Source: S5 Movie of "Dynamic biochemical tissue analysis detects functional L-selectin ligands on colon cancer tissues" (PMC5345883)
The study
The authors perfuse 10 µm microspheres coated with L-selectin over human colon tissue sections in a parallel plate flow chamber, to test for ligands that work under shear flow, and compare this with ordinary immunofluorescence.

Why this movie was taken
It puts the paths of two representative microspheres on the same field of tissue in both kinds of image. The tissue is a 5 µm formalin-fixed, paraffin-embedded section of signet ring cell carcinoma (SRCC) of the colon. Left panel, from its appearance: phase contrast recording made during flow. Right panel, from its appearance: immunofluorescence image of the same tissue, stained after the flow assay with HECA-452 antibody (green), which recognises sialofucosylated groups found on selectin ligands; it is therefore not a live recording. The red marks are taken to be the microsphere tracks, transferred to the right panel by stage coordinate mapping. 10x objective. No clock or scale bar is printed; the shear stress and flow direction for this movie are not stated.

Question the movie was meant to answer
How do the microspheres move over the tissue, and how do their paths compare with the HECA-452 staining?

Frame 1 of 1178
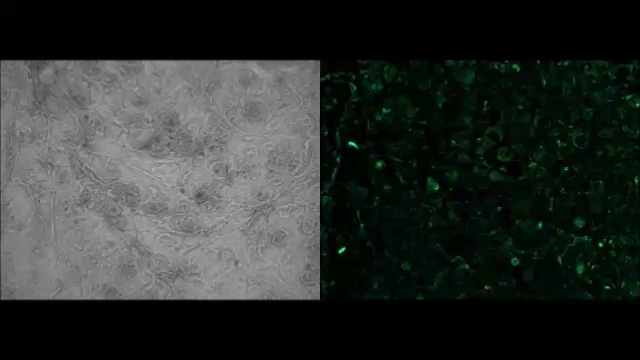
The tissue here is a fixed, dead slice of signet ring cell carcinoma, so it cannot respond; what can act is the chemistry its cells left exposed at the cut face. In this cancer, poorly cohesive cells swollen with mucin infiltrate the stroma singly or in clusters, and phase contrast shows rounded cell profiles and darker clusters among wavy, fibre-like strands that are probably stroma. L-selectin normally lets leukocytes roll: its lectin domain binds sialylated, fucosylated, often sulfated glycans on mucin-type or other scaffolds, and the bonds form and break fast enough to slow a cell in flow without necessarily stopping it. The coated microspheres isolate that adhesion step, since they have no cytoskeleton, microvilli or signalling.

HECA-452, applied after the flow assay, maps its sialofucosylated epitope unevenly: a few cells or cell fragments stain strongly, others show weak rims or diffuse bodies, thin strands trace some borders, and much of the tissue is nearly unstained. The epitope is therefore sparse here, and its presence alone does not prove a working ligand, because scaffold, sulfation and accessibility also matter. A few small dark dots of similar size, one beside a dark cell cluster, are probably microspheres, but one frame cannot show whether they move and no track is drawn. The tissue's ability to hold L-selectin under shear is still untested in this movie.

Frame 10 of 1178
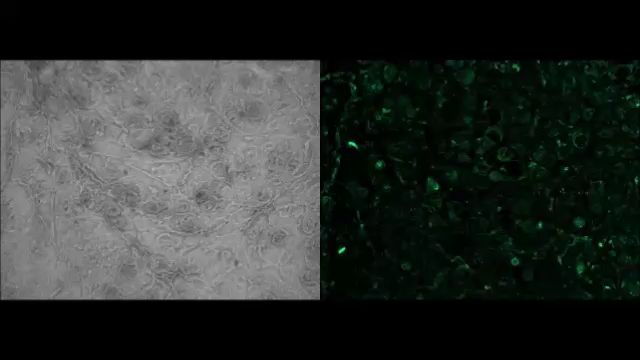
Microspheres are already passing over the section. One starts as a small dark dot beside a dark cell cluster and moves downstream by only about four of its own diameters. A second, on a neighbouring path over the pale, strand-crossed tissue, goes the same way roughly five times faster; together they give the flow direction.

The difference alone does not show adhesion. Fluid moves slowest next to the wall, so the slower microsphere may simply be gliding close to the tissue, and its even displacement, without a stop or a lunge, is what passive gliding would look like. Very brief L-selectin bonds could also slow it. In the companion recording of hIgG-coated microspheres over a similar SRCC section, every sphere that could be followed was at least about one and a half times faster than this one, which leaves room for weak bonding, but the shear in the two recordings may differ. The faster one is probably carried nearly free by the fluid, higher above the tissue; rotation cannot be resolved in either.

No red track is drawn yet, so whether a restrained path follows HECA-452 staining remains open.

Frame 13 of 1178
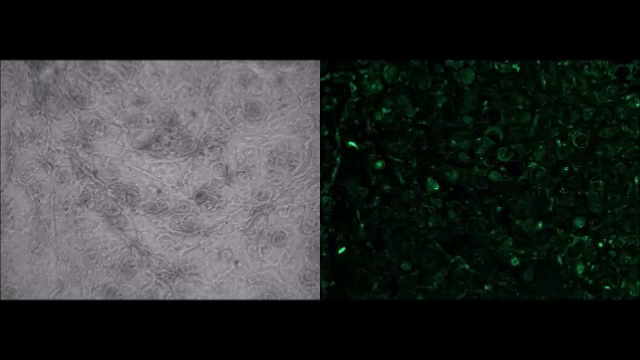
The section continues to carry microspheres at very different speeds. The slow one advances another one to two of its diameters over the pale tissue between cell clusters, while the neighbouring fast one covers about five times that distance and reaches the next cluster. A third dark dot now stands clear above the large central cluster. It probably came from over the dark cell upstream, which would make it faster still.

Three microspheres at three steady speeds are what flow alone could give, since a sphere's pace rises with its height above the tissue. Repeated, very brief L-selectin bonds on the slowest remain possible, but nothing yet shows it stopping or changing pace as a bond forms or breaks. All of this movement falls in one step, with the microspheres still together on either side, so these pauses reflect recording cadence rather than bond arrests.

Another microsphere-sized dot, downstream of the right-hand clusters, does not move; it could be a firmly held microsphere or a fixed tissue particle. With no track drawn, the link to HECA-452 is still untested.

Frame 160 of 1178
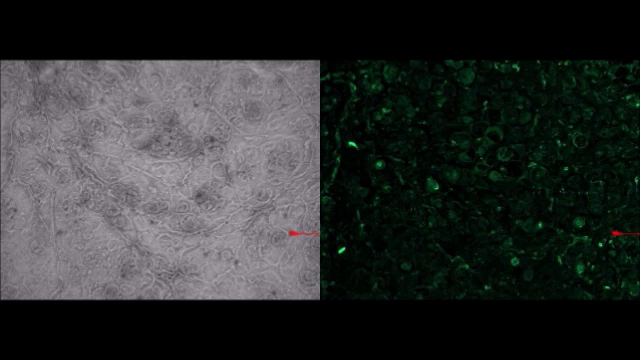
The tissue now slows microspheres far more strongly than before. The first tracked one enters from upstream, covers about five diameters quickly, then brakes near the edge of a rounded cell profile. Its track then lengthens by only about two diameters, in ever smaller steps. This fits capture by a first few L-selectin bonds, then slow rolling as more bonds share the load, although surface roughness could contribute. An untracked microsphere is caught as well: farther downstream it settles on a dark rounded cell profile and then barely creeps.

Both captures contrast with the slow microsphere of the opening, which crosses the downstream tissue at nearly constant speed and leaves, moving some twenty times faster than the tracked one now does. That one was at most weakly bound, or simply near the wall. Others still pass freely, while the immobile dot has not moved and remains ambiguous.

On the HECA-452 map, braking occurs over weakly stained tissue, just upstream of small bright spots. Strong staining directly beneath is thus apparently unnecessary, unless the mapping is slightly offset.

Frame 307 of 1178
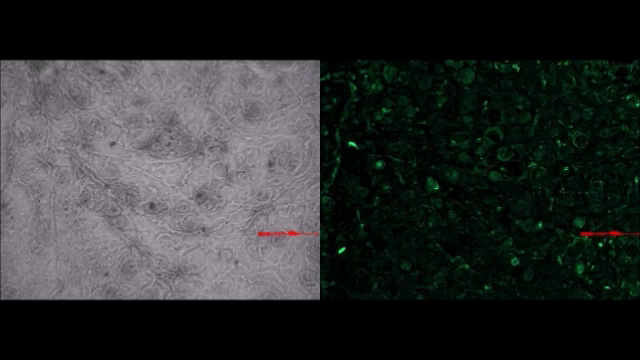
The captured microsphere has not been fixed in place: the tissue first holds it almost still, then lets it go forward about four of its diameters and settles it into slower, nearly even creep. This is what rolling on few bonds would look like. Shear probably broke the last load-bearing L-selectin bonds at the braking site, and new ones formed downstream before the sphere could return to free flow. The roughly threefold drop from burst to creep suggests more or longer-lived bonds, although surface relief could also contribute.

On the HECA-452 map, the creep begins as the track nears a stained strand and now skirts its edge, below a rounded stained cell. That fits local ligand there, but the near-stop occurred over weak staining, so epitope brightness does not simply predict grip.

Elsewhere, a dark dot just downstream of the large central cluster also becomes slow, probably another microsphere being restrained, while others cross much faster.

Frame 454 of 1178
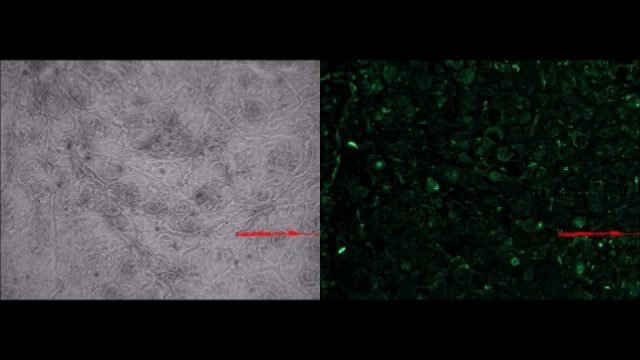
The tissue keeps the tracked microsphere rolling without stopping or releasing it: it advances another four to five diameters in small steps, slightly faster in the second half. A gain and loss of L-selectin bonds that stays near balance would do this, with shear peeling bonds off behind as new ones form ahead. Modest variation between steps fits a few bonds acting at a time.

On the HECA-452 map, the track passes below the rounded stained cell and beyond the thin stained strand. The tissue directly beneath is diffusely stained, somewhat above the average for this field though far below the bright cells, and the microsphere neither brakes nor speeds up as it leaves the strand. Functional ligand is therefore probably more continuous than the bright epitope, although surface drag or slight mapping error could contribute.

Grip is not confined to this path. An untracked microsphere creeps across the lower central cell cluster about twice as fast, over little obvious staining. The one downstream of the large cluster also continues, slowing as it nears the dark strand-like tissue, and the one caught on the dark rounded cell still creeps. Others pass quickly, while the immobile dot stays put.

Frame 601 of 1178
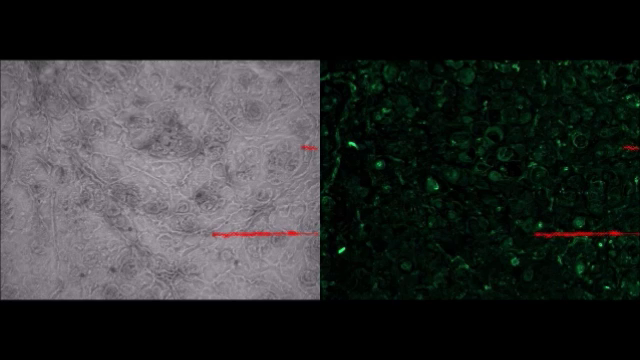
The tissue now restrains a second tracked microsphere while the first keeps rolling. The newcomer creeps in along the upstream side of the right-hand cell cluster, somewhat faster than the first, and shows no fast approach before slowing. It was therefore probably already bound when it entered the view. The HECA-452 stain under its path is diffuse, a little stronger than in most of the field but far below the bright cells, so again grip does not require bright staining.

The first microsphere covers another five diameters or so unevenly and sways slightly sideways before returning to line. Asymmetric L-selectin bonds would do this, as would surface relief. Its largest step, nearly one diameter, has no match of that size in the newcomer or the untracked creepers at that moment, and the newcomer's own quicker stretch follows while the first keeps its pace. Loss of a load-bearing bond is thus likelier than a change in flow. The first passes beside, but not over, a bright spot without stopping, over tissue fainter than before, which strengthens the case that faintly stained tissue can support rolling. The immobile dot remains put.

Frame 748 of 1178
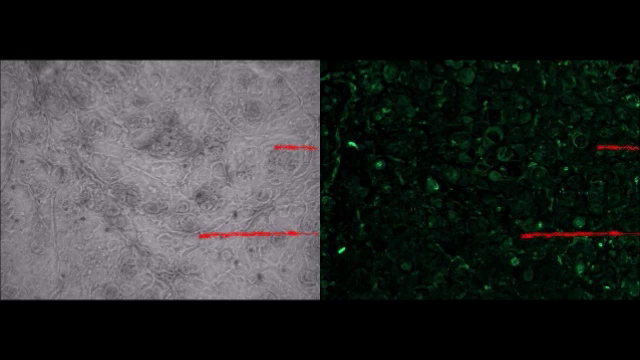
The tissue keeps both tracked microspheres rolling but now grips them differently. The first covers about three diameters, slows almost to a stop midway while edging slightly sideways, then resumes; the second goes about twice as far in uneven steps. While the first nearly stalls, the second keeps moving and makes one of its larger advances. That opposition cannot come from a shared change in flow or recording cadence. Each sphere is therefore probably governed by its own local balance of L-selectin bonds, more or longer-lived ones briefly holding the first, although local relief could contribute.

On the HECA-452 map, the first stalls over dim tissue beyond the bright spot, again separating grip from staining intensity. The second crosses diffusely stained tissue and is only now nearing a ring-stained cell.

Untracked microspheres show capture itself late in the interval. One that glides in at about half a diameter per frame brakes beside the dark strand-like tissue, and another drops to a slow creep in the lower part of the field, not far upstream of the older immobile dot. A third passes between the right-hand clusters at a similar steady glide and has not been slowed. More dots are scattered downstream than before.

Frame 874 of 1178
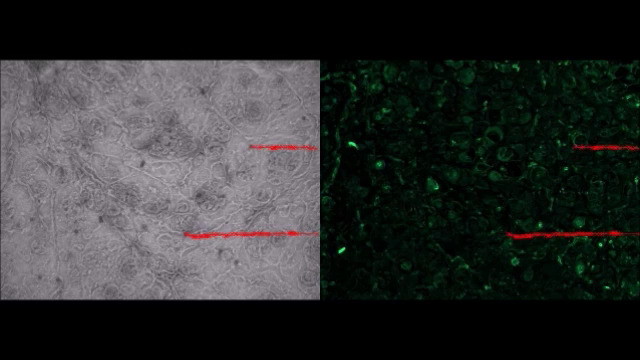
The tissue now makes the second tracked microsphere stick and slip, while the first rolls on with a pause of its own. The second moves less than one diameter over nearly half the interval, advances two to three in quick steps, slows sharply again, then jumps once more. The first nearly halts just as the second makes its first advance, so a shared change in flow or recording cadence cannot explain it; more likely, shear broke the last load-bearing L-selectin bonds there and new ones formed downstream, although surface relief could also release a sphere. The final jump is less telling because the first is also moving faster by then, swaying slightly sideways.

On the HECA-452 map, the long stall lies just upstream of the ring-stained cell, in one of the dimmest patches on that path, and the shorter one along the cell's rim. Ligand there may have helped recapture, but the rim does not hold the sphere longer.

The untracked microsphere that was gliding between the right-hand clusters keeps its steady pace across the field, then slows about sixfold within a few frames as it nears the dark strand-like tissue. So abrupt a change fits capture better than passive drag.

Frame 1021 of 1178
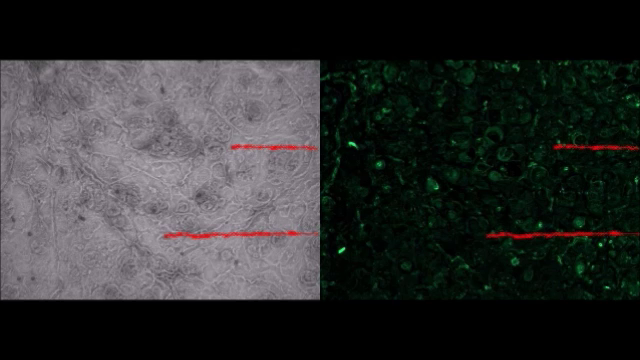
The tissue now rolls both tracked microspheres at nearly the same average pace, about four diameters each, though in different rhythms. After a shared quicker start, the first nearly halts while the second goes on by about one diameter; then the second pauses as the first lunges. This again points to each sphere's own gain and loss of L-selectin bonds rather than a common change in flow, although local relief could contribute.

On the HECA-452 map, the second leaves the ring-stained cell and passes beside a small bright spot without a long stall; the first nearly halts over diffuse stain, then passes a faint spot and takes one of its larger steps there. Brighter epitope again does not mean stronger grip.

The clearest hold is on an untracked sphere beside the dark strand-like tissue: after creeping about four diameters, it stops and stays in place for the rest of the interval, probably on more or longer-lived bonds, or lodged against relief. Another, passing above the large central cluster, creeps about twice as fast as the tracked pair, so grip varies across the section.

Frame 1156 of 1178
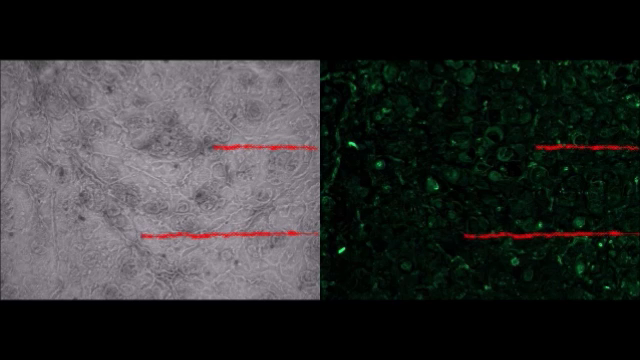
The tissue holds both tracked microspheres in slow rolling to near the end of the movie, with neither freed nor firmly stopped. The first covers four to five diameters in stick-slip fashion: it creeps with brief pauses, lunges more than one diameter within a few frames, settles into a fairly even creep, then nearly halts. The second creeps over three to four diameters and does not lunge when the first does. A change in flow or recording cadence would have moved both, so the lunge probably reflects local loss and replacement of the first one's L-selectin bonds, although relief could contribute.

On the HECA-452 map, the first passes from diffusely stained into nearly unstained tissue and slows there, while the second crosses more strongly stained tissue with small spots to reach the upstream edge of the large central cluster. Epitope brightness still does not predict grip; low-density ligand, or ligand that HECA-452 misses, could support rolling.

The untracked sphere above that cluster creeps steadily, over twice as fast as the tracked pair, suggesting weaker grip there, while the one beside the dark strand-like tissue has not moved at all. Others still pass quickly, and the immobile dot remains ambiguous.

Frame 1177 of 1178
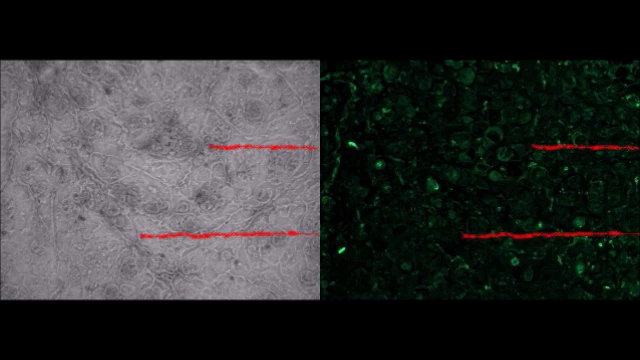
The tissue ends the movie holding the first tracked microsphere almost still while the second keeps creeping. The first has reached the dark strand-like tissue and its track barely lengthens, prolonging the near halt seen just before. The second advances about one diameter in small steps onto the upstream edge of the large central cluster. Because it moves while the first does not, flow has not stopped; the first is probably held by more or longer-lived L-selectin bonds. Untracked microspheres also slowed beside this strand-like tissue, and one is still stopped there, so it may offer better ligand, or simply relief that catches spheres.

Another microsphere crosses the pale tissue between the two paths some thirty times faster than the second, probably unbound or too far above the surface to bind.

On the HECA-452 map, the first is held over nearly unstained tissue. Across the movie, these two paths show L-selectin-compatible slow rolling, but epitope brightness did not predict where it was strongest. This movie has no control of its own; in the companion recording of hIgG-coated microspheres over a similar section, none crept like this, which favours L-selectin bonds over relief alone.

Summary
The tissue is fixed, so only chemistry left on its cut surface can act. L-selectin on the microspheres probably binds sialofucosylated glycans through short-lived bonds. Shear breaks bonds behind while new ones form ahead, producing slow rolling. No clock is printed, so times are frame numbers. Early on (frames 1–13), microspheres cross the section at very different but steady speeds, at most weakly held. By frame 160, the first tracked microsphere has entered fast and braked at a rounded cell profile, and an untracked one has been caught on another. The first is then released over a short distance and creeps on, covering about 35 diameters from braking to frame 1177. By frame 601, a second is creeping over the right-hand cell cluster, without a visible fast approach. It sticks and slips by frame 874 and reaches the large central cluster near the end. Several untracked microspheres glide in, slow abruptly and creep, and one stops beside dark strand-like tissue from about frame 920. Others pass quickly throughout, so grip varies across the section and between spheres. The companion S1 movie, apparently the same recording with a clock, shows the same tracks advancing equally far per frame. At its 30 frames per second, the first rolls about one diameter, or 10 µm, per second.

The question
Largely answered for these two paths. Both tracked microspheres move slowly downstream along nearly straight paths, with stalls, small lunges and slight sideways sway (frames 73–1177), while others pass far faster. This resembles selectin-mediated rolling, although rotation is not resolved. In the companion control, hIgG-coated microspheres over a similar SRCC section all pass quickly and none creeps, which argues that L-selectin bonds, not relief or wall drag alone, do the slowing; shear there may differ. On the HECA-452 map, the first path crosses tissue of average staining and the second somewhat stronger, diffuse staining, both far below the bright cells. The first ends over nearly unstained tissue (frame 1177), and the second has its longest stall in a dim patch just upstream of a ring-stained cell (by frame 874). Time spent at each place did not correlate with local staining on either path. Two chosen paths and possible mapping error prevent a general conclusion.

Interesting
1. Dim tissue supports slow movement. Sparse epitope may suffice, or L-selectin may use ligands that HECA-452 misses, such as sulfated glycans. The mismatch is fairly clear along these paths; its cause is uncertain. The companion movies report that EDTA and sialidase abolish adhesion on colon cancer tissues, so the missed ligand is probably also calcium-dependent and sialylated. Test by correlating many tracks with HECA-452 and MECA-79 staining, before and after removing sulfated glycans.

2. The two microspheres stall and lunge independently (frames 565–1177): their steps show no positive correlation. Each sphere probably depends on a few local bonds; in other work, bond off-rate, bond strength and the number of bonds set the rolling speed of ligand-coated microspheres on selectin (PMC4694797). I am confident that the events are independent, less so that bond rupture causes them. Test with faster recording, several shear stresses and graded L-selectin densities: pauses should shorten at lower density, whereas pauses set by relief should recur at the same sites.

3. Several microspheres slow abruptly near dark strand-like tissue (frames 740–1177), and one stops. Stroma or mucin deposited there might carry ligand, or surface relief might help trap spheres that already bind. The hIgG control makes relief alone less likely, but my confidence in a ligand hotspot is low. Test by mapping surface height, staining for mucin and collagen, reversing flow, and treating the section with mucin-degrading protease.

